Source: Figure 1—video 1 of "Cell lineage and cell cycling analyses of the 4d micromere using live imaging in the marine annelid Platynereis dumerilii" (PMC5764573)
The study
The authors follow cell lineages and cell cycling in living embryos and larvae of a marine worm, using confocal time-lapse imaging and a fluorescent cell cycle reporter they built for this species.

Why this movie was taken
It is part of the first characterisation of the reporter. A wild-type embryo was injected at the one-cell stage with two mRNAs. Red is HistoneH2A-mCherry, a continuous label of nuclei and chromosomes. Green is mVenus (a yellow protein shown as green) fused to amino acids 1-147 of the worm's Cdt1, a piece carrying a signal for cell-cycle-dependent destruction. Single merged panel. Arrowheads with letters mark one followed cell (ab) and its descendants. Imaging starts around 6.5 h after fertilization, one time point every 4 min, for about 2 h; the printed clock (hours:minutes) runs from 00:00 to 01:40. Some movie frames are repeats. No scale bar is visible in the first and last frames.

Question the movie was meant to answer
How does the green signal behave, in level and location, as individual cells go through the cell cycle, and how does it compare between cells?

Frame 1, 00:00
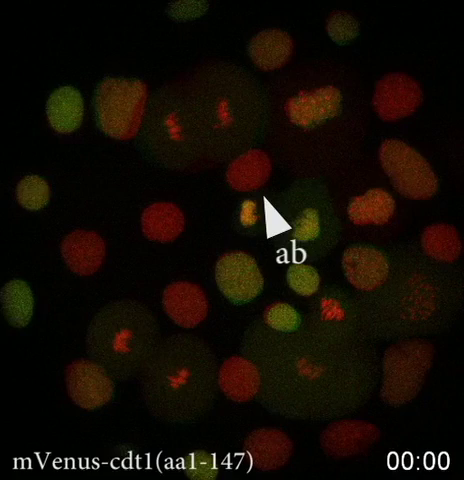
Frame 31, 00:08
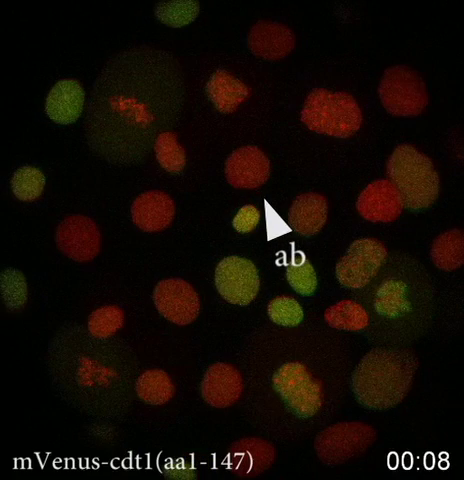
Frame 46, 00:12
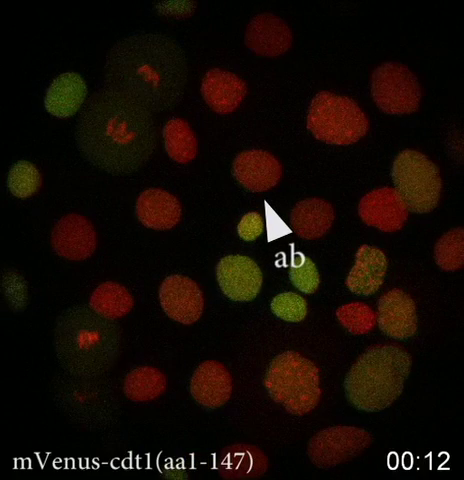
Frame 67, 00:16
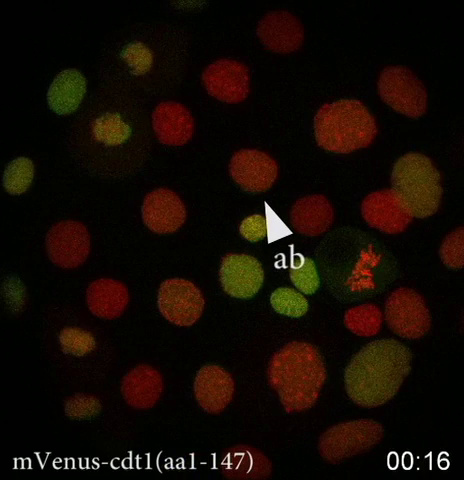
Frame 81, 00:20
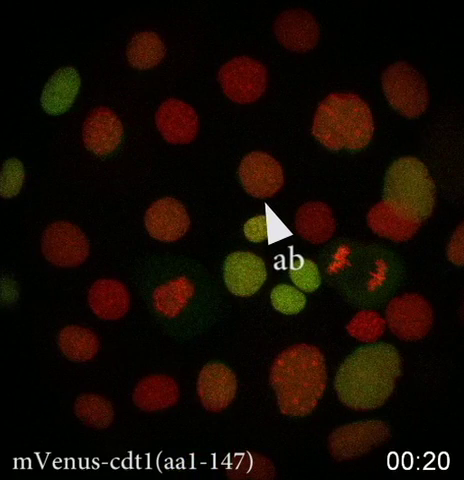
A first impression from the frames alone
A small cell clears its reporter at once, then stays low for over an hour without dividing. Seen: this small nucleus holds mVenus at about 00:04 and has lost most of it by 00:08-00:12. It can be followed at nearly the same place to 01:40 with no mitosis. Its reporter stays low for most of that time and appears to rise modestly only near the end. Inference: it lengthens a low-reporter phase, most simply S phase, whereas small daughter a lengthens a high-reporter phase that looks like G1. Small daughters may therefore slow their cycles in at least two ways. The notes stress only retention and do not follow this cell.

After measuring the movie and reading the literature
Small daughter cell with a stretched low-reporter phase
In one marine worm embryo, one small daughter of a very lopsided division clears its cell-cycle reporter on the usual schedule but then stays low about three times longer than most cells and does not divide for the 100 minutes filmed, more likely held in G2 than in DNA synthesis, though no test of its phase exists.

Two tests that this claim needs are missing: nothing measures DNA synthesis in this cell, and no independent embryo could be followed. What follows is one cell in one embryo.

When a very large cell pinches off a small daughter at the start of the movie, the two sisters take different schedules. The large one never drops its Cdt1 reporter below a green/red ratio of 0.28 and is in mitosis again by 28-32 min. The small one reforms its nucleus at 4 min, clears the reporter by about 16 min, and stays a single, non-growing nucleus to 100 min. Sisterhood is inferred from paired plates in one outline.

The first reader's observation holds. The ratio sits at 0.04-0.07 from 16 to 56 min and climbs slowly to 0.33; the green-only version agrees. Clearing itself is ordinary, 12 min against a median of 12. The duration is not: 48 min, the longest of 29 completed low bouts, others at most 36. Eighteen other cells took 40-80 min from telophase to mitosis; this one passes 96 min undivided.

It should not be widened. Of 11 small nuclei that clear, only this one and, more mildly, track 49 stay dark for 36 min or more; four others with complete bouts took 20-24 min. Smaller nuclei tend to have longer bouts, but this weakens to p=0.09 among cells born early enough to be followed.

The interpretation needs changing. The reader chose S phase. The paper's EdU pulse found 51 S-phase nuclei with the reporter and 7 without, and 23 dark nuclei without EdU; it labels b's dark phase mostly G2. Stretched G2 is the better reading, about 70%, with reservations: EdU was done at 12 hpf, 7 of 30 dark nuclei were in S phase, and the final climb here is slower than in most cells (40 min and unfinished, against 16-32 in most). Weak translation is less likely given bright histone, but is not excluded.

The paper does not show this cell, but it plots the same trace in another small daughter, the mesodermal stem cell 8ML/8MR, in five of five traces from three samples, described as short G1 and long G2. Together with cell a and the germ cells, which keep their signal, slowing before or after reporter clearing is already in print in substance. What the movie adds is an earlier example with fine timing. I score it as a new case of a known kind, of modest interest.

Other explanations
1) Prolonged S phase (first reader). For: Cdt1 is destroyed in S and 7 EdU+/mVenus- nuclei exist. Against: most EdU+ nuclei keep mVenus, most dark nuclei are EdU-. About 18%.
2) Low translation or little inherited mRNA, hiding a normal rise. For: not measured; the rise is slow. Against: red histone, also from injected mRNA, is brighter than the median (R 117 vs 88 at 60 min), though protein can be inherited; it would not explain the absent division. About 8%.
3) Tracking swap, missed division, focus or display artefact. Against: continuous montage and smooth track, agreement of green-only movie. About 2%.
4) Permanent exit in G1/G0. Against: exited ciliated cells keep high mVenus in the paper. About 2%. A lasting G2 arrest is within the best reading and cannot be separated from slow G2 here.

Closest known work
PMC5764573 (source, opened): nearest. Same reporter and species, same trace in small daughter 8ML/8MR. What is left as new: one earlier, unidentified small daughter of an early cleavage, at 4-min steps, beside a sister that divides in about half an hour. It also cites leech teloblasts with lengthening G2 (Bissen and Weisblat 1989, not opened).
PMC6805352 (opened at passages): Platynereis episphere lineage; cycle lengths differ between regions; no reporter phases in the passages read, this cell not matched.
PMC5725810 (opened at passages): asymmetric division genes in early Platynereis; no phase timing by sister in the passages read.
PMC9641140 (opened at passages): C. elegans embryo FUCCI; extended gap phases in particular cells; other organism.

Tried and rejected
Swap or missed division. Red-channel or display artefact. 'Clearing is unusually fast': rejected, 12 min equals the median.
Went against my first draft: (a) 'small clearing cells in general stay dark long' fails. Of 11 small clearers (early area <1,050 px), only 2 are low for 36 min or more; the other 4 completed ones are low 20-24 min and 5 are cut off by the movie end or loss of track. (b) Nuclear area against low duration: Spearman -0.64 without the focal cell (n=28, one bout per track), but -0.42, p=0.09 (n=17) for cells born by 40 min; areas are projected, so size dependence is not established. (c) Track 49's followed time is not outside the normal range.
Undecided: whether the focal cell enters prophase at 100 min (red variation 0.07-0.11 from 16 to 96 min, 0.14 at 100). Video 3 could not be used. Eight literature searches found no paper on this cell; they match titles and abstracts only.

